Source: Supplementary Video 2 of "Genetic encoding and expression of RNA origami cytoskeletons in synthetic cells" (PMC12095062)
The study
The authors build synthetic cells from giant unilamellar lipid vesicles (GUVs) and test whether RNA origami, RNA designed to fold as it is transcribed, can be made inside them from a DNA template by T7 RNA polymerase. No living cells are filmed.

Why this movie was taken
It tests Mg2+ as an external trigger. The GUV was loaded with DNA template for the 3H-4DT-iSpi tile, polymerase, nucleotides (4 mM in the caption, 1 mM in the Methods), 1 mM Mg2+ and DFHBI-1T dye. A Mg2+ ionophore (10 µM) was added outside for 2 h; the movie begins after a further 5 mM Mg2+ was added outside, at 37 °C. Confocal, single panel. DiD labels the membrane (blue in the paper's figure; cyan-white here). The iSpinach tag on the RNA binds DFHBI-1T and reports RNA origami (orange in the figure; presumably the yellow-orange here). The printed clock runs 00:00 to 03:14, apparently h:min, about 2 min per frame; the caption says 4 h. Scale bar 10 µm.

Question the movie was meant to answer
Does the RNA signal change after Mg2+ is added, and if so when, and inside or outside the vesicle?

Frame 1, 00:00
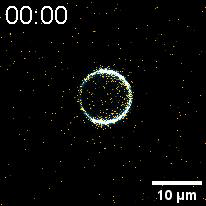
The synthetic cell is poised but nearly silent: T7 RNA polymerase, DNA template and nucleotides are sealed inside one lipid vesicle, probably with too little free Mg2+ for appreciable transcription. The polymerase needs Mg2+ at its active site to join nucleotides, and each NTP also binds about one Mg2+. The 1 mM loaded would therefore be largely tied up, especially if NTPs are at 4 mM. A lipid bilayer barely passes Mg2+ by itself; the ionophore should carry it inward down the gradient just created outside. If so, RNA should be made and folded in the lumen, where its iSpinach aptamer would bind DFHBI-1T and make the dye fluoresce. Mg2+ also helps RNA fold, so a brighter signal could reflect better folding as well as more RNA.

The DiD-labelled membrane forms a closed, round shell about 10 µm across, with no visible rupture. The lumen holds only scattered iSpinach-channel specks, somewhat denser than outside and most frequent near parts of the membrane. These could be a little RNA made at 1 mM Mg2+, dye background or DiD bleed-through; one frame cannot distinguish them. This is the baseline: a rise confined to the lumen would support triggered synthesis inside, whereas signal outside would suggest leakage.

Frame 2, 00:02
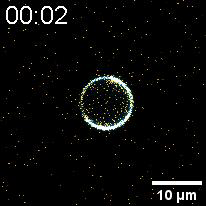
The synthetic cell has not visibly responded in the first two minutes. iSpinach-channel specks in the lumen remain sparse and have only changed places. They look slightly more evenly spread, but this is no more than expected from photon noise, and no rise appears outside.

The polymerase itself is unlikely to explain the silence. In other work, T7 RNA polymerase at 37 °C adds up to a couple of hundred nucleotides per second with ample Mg2+, so one tile-length RNA should take seconds. The delay more probably reflects slow ionophore-carried Mg2+ entry, Mg2+ capture by NTPs, or the time needed to accumulate enough folded aptamer to detect. This frame cannot separate these.

The DiD-labelled membrane stays closed, round and about the same size while the vesicle shifts by roughly a micrometre, probably through passive drift. The added 5 mM Mg2+ has therefore caused no visible rupture or collapse, and the compartment remains suitable for the test.

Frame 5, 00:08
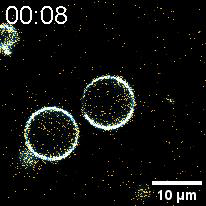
The synthetic cell still shows no convincing RNA production eight minutes after Mg2+ was added. iSpinach-channel specks in its lumen shift from moment to moment without a sustained rise, so any RNA made is too little, or too poorly folded, to stand out. Mg2+ may still be entering or being captured by NTPs.

A second vesicle of the same size, about 10 µm across, has drifted in beside it, probably carried by fluid flow or settling. Its lumen is similarly sparse, so low signal is not peculiar to the first vesicle, assuming both were loaded alike. Their DiD-labelled membranes remain separate, about 2 µm apart, with no sign of fusion or mixing of contents.

Hazy patches also come and go outside. Most carry DiD as well as iSpinach-channel signal, suggesting out-of-focus vesicles or lipid debris. The weak patch farther away has little evident DiD and remains ambiguous. Since the original membrane stays closed and its lumen does not brighten, these passing patches give no good evidence of leaked RNA.

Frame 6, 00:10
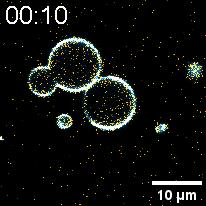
The synthetic cells are now touching, but there is still no sign of triggered RNA production. In the original vesicle, iSpinach-channel specks remain about as sparse as before, and the newly arrived lumens are similar, so ten minutes has not yielded detectable folded RNA.

A large vesicle, perhaps the earlier neighbour, now presses against the original one. A continuous DiD-labelled membrane separates their lumens, so this is contact without visible fusion. Mg2+ can promote such adhesion by screening or bridging lipid headgroups, though chance crowding would look the same.

The large vesicle also carries a smaller lobe, with no clear membrane across the neck. Their lumens may be continuous, through incomplete fusion or because water loss to the saltier outside left spare membrane to bud. A dividing wall could still be missed, since steeply oriented DiD membrane also looks faint on the original vesicle. The lobe was not seen forming, so its origin is unknown.

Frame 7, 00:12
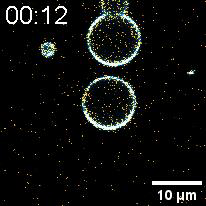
The synthetic cells have separated, so their contact was probably a brief, weak encounter rather than lasting adhesion. The original vesicle keeps its place, size and closed DiD-labelled membrane, while a similar-sized vesicle now lies about 2 µm away. If this is the earlier partner, any Mg2+ bridging was too weak to hold them; if it is a newcomer, the partner has simply drifted off. Either way, the two did not fuse.

This neighbour has a hazy, DiD-bearing attachment, about as wide as the earlier lobe, where its own outline fades. That fits the same lobed vesicle turned around, but an out-of-focus vesicle pressed against it would look alike, so continuity between their lumens stays unproven.

Both lumens remain sparse in the iSpinach channel, with no clear sign of RNA accumulation. A small iSpinach-channel patch appears on one side of the original membrane. It could be membrane-associated RNA, stuck lipid debris or noise, and only persistence would make it meaningful.

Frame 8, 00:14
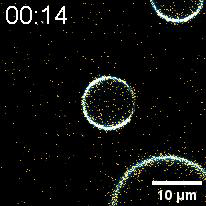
The original synthetic cell may hold slightly more signal in its lumen, but this is not yet convincing evidence of RNA production. iSpinach-channel specks inside look somewhat denser than two minutes ago, most clearly toward one side, while the medium outside has not risen. Newly made RNA origami could begin this way as Mg2+ enters, but the change is close to earlier flicker and needs to persist.

The patch on its membrane has gone, which argues against a stable RNA deposit there; noise or passing debris fits better. The DiD-labelled membrane is faint along the opposite side, but the vesicle stays round and the same size, so rupture is unlikely.

The close neighbour has left, and a similar-sized vesicle and a much larger one now lie farther off. In the larger one, specks gather just beneath the membrane and thin out deeper inside. Freely diffusing RNA should fill the lumen evenly, so these probably reflect out-of-focus membrane or DiD bleed-through, although membrane-associated RNA remains possible.

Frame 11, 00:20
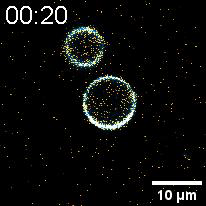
The synthetic cell still has no sustained RNA signal 20 minutes after Mg2+ was added. The hint of extra lumenal signal at 00:14 persists at a similar level without clearly growing: iSpinach-channel specks stay scattered, shift position, and remain somewhat denser than in the unchanged medium. Slow transcription could hide in this plateau, but so could dye or DiD background. If RNA is being made, free Mg2+ is probably still limiting, because ionophore entry is slow or NTPs bind what enters.

The stretch of membrane that looked faint at 00:14 now carries DiD again, while the vesicle stays round and about 10 µm across. This supports a closed bilayer whose signal varies, rather than a pore.

The large vesicle has drifted away, and a smaller one, about 8 µm across, now lies roughly 3 µm off. Its lumen looks more speckled, but its grainy, diffuse membrane suggests a cut away from its equator, where out-of-focus membrane could add signal. It is therefore weak evidence that this vesicle started transcription earlier.

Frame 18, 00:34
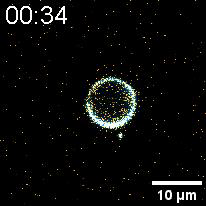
The synthetic cell still shows no clear RNA build-up 34 minutes after Mg2+ was added. iSpinach-channel specks in its lumen stay denser than in the medium but fluctuate without a steady climb. They look richer at 00:34, mainly just inside the membrane. There the DiD-labelled membrane also abruptly looks thicker and the vesicle about 5% narrower, which suggests a cut slightly off its equator, adding out-of-focus membrane signal. Water loss to the saltier medium could also shrink it, but would not by itself thicken the outline. Slow transcription remains possible, probably held back by scarce free Mg2+, but only a rise through the lumen's centre would support it.

One side of the membrane loses much of its DiD signal from 00:28 to 00:32, then regains it. No speckled plume spreads from it and the vesicle stays round, so this was probably not a lasting pore. The neighbour has left, and compact DiD-bearing particles, probably lipid debris, pass by without visibly fusing.

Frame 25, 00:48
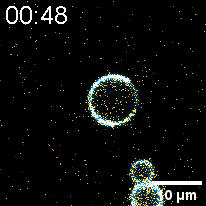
The original synthetic cell still makes no detectable wave of RNA by 48 minutes. iSpinach-channel specks flicker across its lumen without a sustained climb since 00:34, while the medium stays sparse, so any transcription remains below what this movie resolves.

Its outline has stayed narrower than at the start, about 9.4 µm across at mid-membrane instead of 10.2, and its DiD band is broader. Both fit the off-equator cut suggested at 00:34; water loss could shrink the vesicle but would not blur its membrane. Such a cut could add out-of-focus membrane to the lumen, perhaps explaining why it is about 1.4 times as bright as in the first frames. The DiD pattern also moves: a strong arc stays on one side until 00:44, then that side thins by 00:46 while the opposite side brightens. Focus alone should not swap sides, so rotation of an unevenly labelled vesicle probably contributes.

Two vesicles, about 5 and 6 µm across, arrive touching, with DiD-labelled membrane between them and no evident fusion. Their lumens look more speckled. Small vesicles have more membrane per volume, so the ionophore could fill them with Mg2+ faster, but out-of-focus membrane also contributes more signal, leaving earlier RNA synthesis unproven.

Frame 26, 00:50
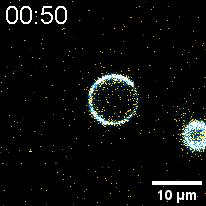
The original synthetic cell still shows no triggered RNA production at 50 minutes. iSpinach-channel specks in its lumen are no denser than at 00:48, perhaps sparser through the centre, and the medium is unchanged. Folded RNA therefore remains below detection, with Mg2+ supply still a plausible limit.

Its DiD-labelled membrane keeps the same strong arc, which ends abruptly beside a faint stretch. That sharp edge favours a local extra lipid layer, or a DiD-rich patch, over a gradual focus effect. The faint stretch is still traceable and the vesicle stays round at about 10 µm, so an open pore is unlikely.

The touching pair has gone, and a vesicle about 6 µm across now lies nearby, its DiD forming a broad band around a small, speckled centre. It is probably multilamellar or cut near its pole. If multilamellar, its stacked bilayers could slow Mg2+ entry. Its iSpinach-channel signal largely accompanies dense DiD and so is poor evidence of RNA, and the faint specks around it are more likely out-of-focus membrane than leakage.

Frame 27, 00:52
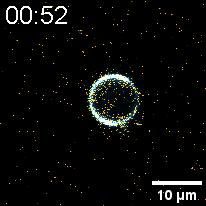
The original synthetic cell still shows no triggered RNA production at 52 minutes. iSpinach-channel specks gather on one side of the lumen and just inside the lower membrane, leaving another part of the interior nearly empty. Freely diffusing RNA should mix across 10 µm within seconds, so this unevenness suggests noise or membrane signal more than a dissolved product building up. A few specks lie just outside the membrane, but with no rise inside to feed them, they are poor evidence of leaked RNA.

The vesicle stays round and the same size. The faint stretch of membrane regains some DiD, and the abrupt end of the strong arc softens, which weakens my case at 00:50 for a local extra lipid layer. Polarised excitation of DiD lying along the bilayer could contribute to the bright arcs on opposite sides, though not to the two flanks differing. The thick-walled neighbour has drifted away without visible contact.

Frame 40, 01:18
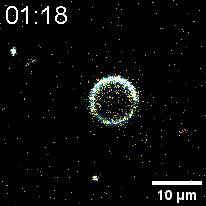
The synthetic cell's lumen has become richer in iSpinach-channel specks, but this is not yet good evidence of triggered RNA at 78 minutes. Specks fill the empty part of the lumen by 00:56, so that gap was noise rather than structure. They then climb to about twice the 00:52 level at 01:06 and settle near one and a half times it. Over the same minutes the outline narrows from about 9.4 to 8.7 µm at mid-membrane and its DiD band broadens, so the slice has probably slid further from the equator, to about 2.5 µm off. Out-of-focus membrane would then add signal to the lumen. At 01:18 specks remain richest beneath the most DiD-rich membrane and sparse in the centre, as membrane signal would be. The medium stays sparse, giving no sign of leaked RNA. Mg2+ supply may still be limiting: many ionophores exchange each Mg2+ for two protons, so if this one does, the lumen's proton supply could also slow entry.

The strong DiD label shifts between 01:04 and 01:18 from two opposite arcs to one cap, as one flank gains signal and the opposite lower side thins. Fixed polarised excitation, which I raised at 00:52, cannot alone explain this; rotation of an uneven membrane or a tilt in focus could. The vesicle stays round, and a DiD-bearing particle near it at 01:10 moves away without visible fusion.

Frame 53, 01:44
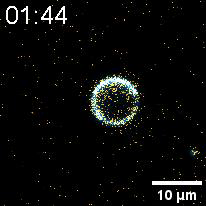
The synthetic cell still shows no clear RNA build-up at 104 minutes. At 01:44 its lumen looks somewhat richer in iSpinach-channel specks than at 01:18, but mainly toward the DiD-rich cap while the centre stays sparse. A similar off-centre cluster at 01:36 had dispersed by 01:40, so this is still within flicker, and the medium stays sparse. A long silence does not rule out Mg2+ entry. If NTPs total 4 mM, they could soak up roughly the first 3 mM entering, so transcription might start only after a lag. If each of the four is at 4 mM, as in standard reactions (PMC7948468), they would outnumber even the 5 mM added outside and could keep free Mg2+ low throughout.

The DiD-rich cap stays in place while an arc on the opposite lower flank strengthens by 01:26, persists to 01:40, then weakens. Free rotation, which I suggested at 01:18, should have moved the cap too, so changing focus or orientation-dependent DiD excitation now seems likelier. The vesicle keeps its position and its narrowed, broad outline while others drift past, so it is probably stuck to the chamber surface and still cut off its equator. A 4 µm vesicle, visible at 01:26, carries both signals throughout, probably from membrane cut near its pole.

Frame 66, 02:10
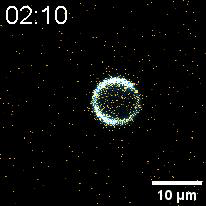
The synthetic cell shows a fuller lumen than it did early on, but still no RNA signal that can be told from membrane at 130 minutes. iSpinach-channel specks spread more evenly through the lumen's centre around 01:56 to 02:02, as dissolved RNA origami would, and thin again by 02:10, especially near the weakly labelled flank. Averaged over these minutes the lumen is about twice as bright as in the first frames, yet the outline also remains narrow, about 8.6 µm at mid-membrane, with a broad DiD band, so out-of-focus membrane could supply much of the gain. The medium stays sparse. Scarce free Mg2+ is not the only possible limit: T7 RNA polymerase may lose activity over hours at 37 °C. DFHBI-1T also crosses membranes in living cells, so it could have leaked out and left some RNA unlit, if the outer medium lacks the dye.

The DiD-rich cap stays put while the opposite lower arc strengthens again by 01:48 and remains, shifting only slightly. Its return to nearly the same place fits a held vesicle with uneven membrane or orientation-dependent excitation better than free rotation. From about 02:00 the vesicle begins to depart from a circle, by some 5%. A slight loss of volume or a growing adhesion to the surface could start this way. Other vesicles and debris pass at 02:00 without visible contact.

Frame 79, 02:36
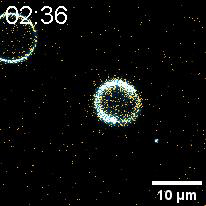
The original synthetic cell gives its strongest lumenal iSpinach-channel signal yet, but the slice changes with it, so this is weak evidence of RNA accumulating. Specks fill the lumen, including its centre, by 02:28 and are densest at 02:32, more than three times the first frames, as dissolved RNA origami would look; the medium stays sparse, so this is not leakage. Over the same minutes the outline narrows from about 8.6 to 7.9 µm at mid-membrane and its DiD band broadens further, as when the slice moves toward the pole and gathers more out-of-focus membrane. By 02:36 the centre has thinned again, leaving more signal near the weakly DiD-labelled flank. RNA made in a sealed vesicle should not vanish within four minutes unless it is degraded or darkened.

The vesicle is also becoming oval, roughly 10% longer than wide by 02:24 to 02:36. That requires spare membrane, probably from lost volume.

A neighbour of similar size arrives with a much thinner DiD outline and a sparse lumen, only about as bright as the lumens at the start. Its thin wall, imaged alongside, suggests the original's broad outline reflects extra bilayers or an off-equator cut rather than general blur. Extra bilayers could slow Mg2+ entry, yet the thin-walled vesicle shows no stronger signal, so that barrier alone would not explain the silence, assuming equal loading.

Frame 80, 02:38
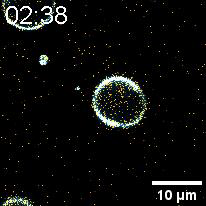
The synthetic cell's lumenal signal drops as its outline sharpens at 158 minutes, which weakens the hint of RNA at 02:32. iSpinach-channel specks fall to about half the 02:32 level, with a small cluster beneath the DiD-rich cap. A dissolved product should have stayed and filled the centre, so out-of-focus membrane probably made much of the earlier fullness. Yet the lumen remains nearly twice as bright as in the first frames, and clearly above the unchanged medium, so a small RNA pool is still possible.

The vesicle's outline widens from about 9.5 to 10.7 µm while its DiD label sharpens and thins, as expected if the optical slice moved roughly 2 µm nearer the equator. True swelling is unlikely: it would need about a quarter more membrane area, far beyond what a taut bilayer can stretch, and saltier medium should draw water out. An off-equator cut therefore explains the broad outline at 02:36 better than extra bilayers. The cap and opposite arc survive, so focus alone does not explain their unevenness. The oval shape survives too, about 10% longer than wide, so it was not a product of the blurred slice.

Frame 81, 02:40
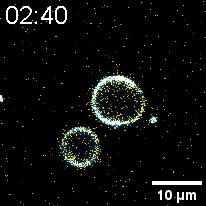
The synthetic cell still shows no RNA build-up at 160 minutes. The cluster of iSpinach-channel specks beneath the DiD-rich cap has dispersed, and the specks are again thinly scattered through the lumen, with a few denser spots near the membrane. The vesicle stays just over 10 µm across, so the slice probably remains near the equator. The low lumenal signal is therefore unlikely to come only from a poor cut, although it still exceeds that of the unchanged medium.

A vesicle about 8 µm across has arrived 2 to 3 µm away, without contact. Its weaker, grainy DiD outline carries iSpinach-channel signal too, while its centre is sparse. The original's weakly DiD-labelled flank likewise shows relatively more iSpinach-channel signal. DiD bleed-through alone should follow DiD strength, so DFHBI-1T held in lipid or membrane-associated RNA might contribute, though display saturation can hide the true ratio. Neither reading shows Mg2+-triggered synthesis.

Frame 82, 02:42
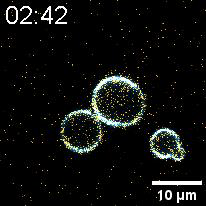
The synthetic cells make contact again, but none shows a clear burst of RNA at 162 minutes. In the original vesicle, iSpinach-channel specks spread more through the centre than at 02:40, a change within recent flicker. They remain about 1.7 times as dense as in the neighbour's lumen and far above the unchanged medium. A little RNA, uneven loading between vesicles, or the original's slightly broader membrane cut could explain that difference, but only a lasting climb would show triggering.

The 8 µm neighbour, if it is the same one, has closed the gap and now touches the original over a short stretch. DiD-labelled membrane lies between them, and the original is no more oval than before contact, so adhesion is weak at most and fusion is not evident. A 6 µm vesicle with a 2 µm lobe also arrives; membrane seems to cross its neck, favouring an attached vesicle over an open bud.

The neighbour's DiD arcs lie on roughly the same opposite sides as the original's, with weaker flanks between. This revives polarised excitation as a shared cause, over local extra lipid layers: the related dye DiI lies in the plane of the bilayer and responds to polarisation in this way (PMC7881160).

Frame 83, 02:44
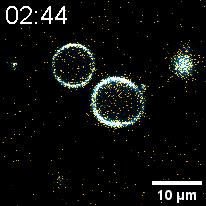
The synthetic cells have come apart again, so the contact at 02:42 was another brief touch without fusion, and RNA production is still not evident at 164 minutes. The original vesicle keeps its place and size, and its DiD-labelled membrane is continuous where the neighbour had touched. Its iSpinach-channel specks remain scattered at about the same density, with no lasting rise in the centre or outside.

A vesicle about 8 µm across now lies on another side, roughly 2 µm away. It may be the same neighbour swept round or a newcomer. Either way, its lumen is little more than half as bright as the original's in the same image, so the two differ in contents, loading or how near the equator they are cut. It is also round, so the original's oval shape, about 10% longer than wide, is its own. The neighbour's DiD is again stronger on the same two opposite sides and weaker on the flanks, which strengthens the case for polarised excitation. The original's unequal flanks still need another cause.

A DiD-bearing particle about 1 µm across now sits against the original membrane, probably lipid debris or a tiny vesicle, with no visible fusion. Farther off, a compact hazy body carries both signals, so it probably reflects out-of-focus or aggregated membrane rather than released RNA.

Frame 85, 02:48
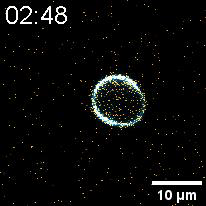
The synthetic cell still shows no triggered RNA build-up at 168 minutes. iSpinach-channel specks fill its lumen, including the centre, at 02:46, but are somewhat thinner by 02:48. This rise and fall matches earlier flicker, and RNA trapped by an intact membrane should have stayed. The lumen remains denser than the sparse medium, so a small, roughly constant RNA pool or dye background is still possible.

The 1 µm particle has left the membrane by 02:46, so it was only loosely attached and had not fused. The neighbour has gone too. A faint patch with iSpinach-channel specks and little DiD appears briefly nearby; it could be the earlier hazy body sinking out of focus and is poor evidence of leakage.

The original vesicle is clearly oval, about 11 to 14% longer than wide, continuing a change that began near 02:00. Its long axis keeps a stable orientation, and the neighbour at 02:44 was round, so drift during scanning is an unlikely cause. The long axis is still about the starting diameter while the short axis has lost roughly 1 µm, so the vesicle has probably lost volume or flattened against a surface. Water crosses bilayers quickly, so a shape change starting two hours after the Mg2+ was added fits slow evaporation or spreading adhesion better than an immediate response to the added salt.

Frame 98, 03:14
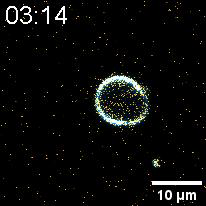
The original synthetic cell may hold a little RNA origami, but 194 minutes have brought no clear burst. Its lumen thins at 03:00 and 03:06, then iSpinach-channel specks fill it, centre included, at 03:10 and 03:14. The outline narrows again from about 9.6 to 9.2 µm at mid-membrane over these last minutes, so the slice has probably slipped and this late fullness may be partly membrane. Averaged since 02:38, the lumen's centre is steady at about 1.7 times its level in the first frames and 1.3 times that in comparably wide slices before 01:00. Out-of-focus membrane should reach the centre only weakly in such slices, so a small lumenal product is plausible, though slow synthesis cannot be told from dye background. The medium stays sparse, so leakage is unsupported.

The oval shape has grown, to roughly 15% longer than wide, while a 6.5 µm vesicle imaged at 03:00 is closer to round. That argues against drift during scanning. Lost volume could leave slack membrane, and surface adhesion could hold its shape. The DiD-labelled membrane stays closed, and passing vesicles and debris leave without fusing.

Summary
The synthetic cell is a lipid vesicle that seals in T7 RNA polymerase, DNA template and nucleotides. The polymerase needs free Mg2+, which NTPs bind, so the ionophore should start transcription by carrying added Mg2+ inward. RNA that folds its iSpinach aptamer should then light DFHBI-1T and stay in the lumen.

In the movie the iSpinach-channel signal in the lumen climbs gradually, to about twice its starting level by 02:00 and more than three times at 02:32. Most of that climb follows the optical slice: the outline narrows from 10.2 to about 8 µm at mid-membrane and blurs, then widens and sharpens at 02:38, when the signal falls to about half its peak. A smaller gain survives: from 02:38 to 03:14 the lumen's centre averages about 1.7 times its starting level. This fits slow, weak RNA accumulation without a sharp onset. Slow Mg2+ entry, Mg2+ capture by NTPs or fading polymerase activity could each limit it.

The DiD-labelled membrane stays closed. The vesicle is round until about 02:00, then becomes oval. Neighbours touch at 00:10 and 02:42, then part without visible fusion with the original vesicle.

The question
The movie answers this partly. Any rise is inside: the lumen gains signal while the medium stays flat. The lasting gain is modest. Compared with slices of similar width before 01:00, the late centre is about 1.3 times brighter, and at 02:44 the original's lumen is about 1.6 times as bright as that of a sharply imaged neighbour. That neighbour is no brighter than vesicles at the start, so not every vesicle responded, if all were loaded alike. I cannot name an onset, because the slice drifts through the first 2.5 hours.

A companion movie triggered by nucleotides shows what a clear response looks like: one lumen rises steadily to nearly three times its starting level by 04:00, with the iSpinach signal pulling clearly away from the DiD signal. Here that separation is slight, so part of the late gain could still be membrane or dye background. The movie also lacks a vesicle without ionophore, added Mg2+ or polymerase, so it does not prove that Mg2+ caused the rise. Those controls, imaged at a held focus, would settle both points.

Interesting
1. The vesicle is round, within about 2%, until 01:58, then turns oval, reaching roughly 15% longer than wide by 03:14. A neighbour at 02:44 is round, so this is not a scanning effect. Lost volume may leave slack membrane, perhaps shaped by adhesion; the two-hour delay fits slow evaporation better than an immediate response to the added salt. I am fairly sure of the shape, not the cause. Three-dimensional imaging, with osmolarity held constant, would test it.

2. The weakly DiD-labelled flank carries relatively more iSpinach-channel signal. This is already true at the start, when the weak flank is on the opposite side, so Mg2+ bridging RNA to lipid is an unlikely cause. Dye in the bilayer, or saturation of the strong arcs in the display, fits better. My confidence is moderate. Vesicles without template and vesicles without DiD would separate these.

3. Vesicles touch and part within about two minutes despite 5 mM Mg2+, so adhesion seems weak with these lipids. I am fairly sure that no lasting adhesion to the original formed, although neighbours cannot be tracked reliably between frames. Faster imaging across Mg2+ concentrations would measure contact lifetimes.

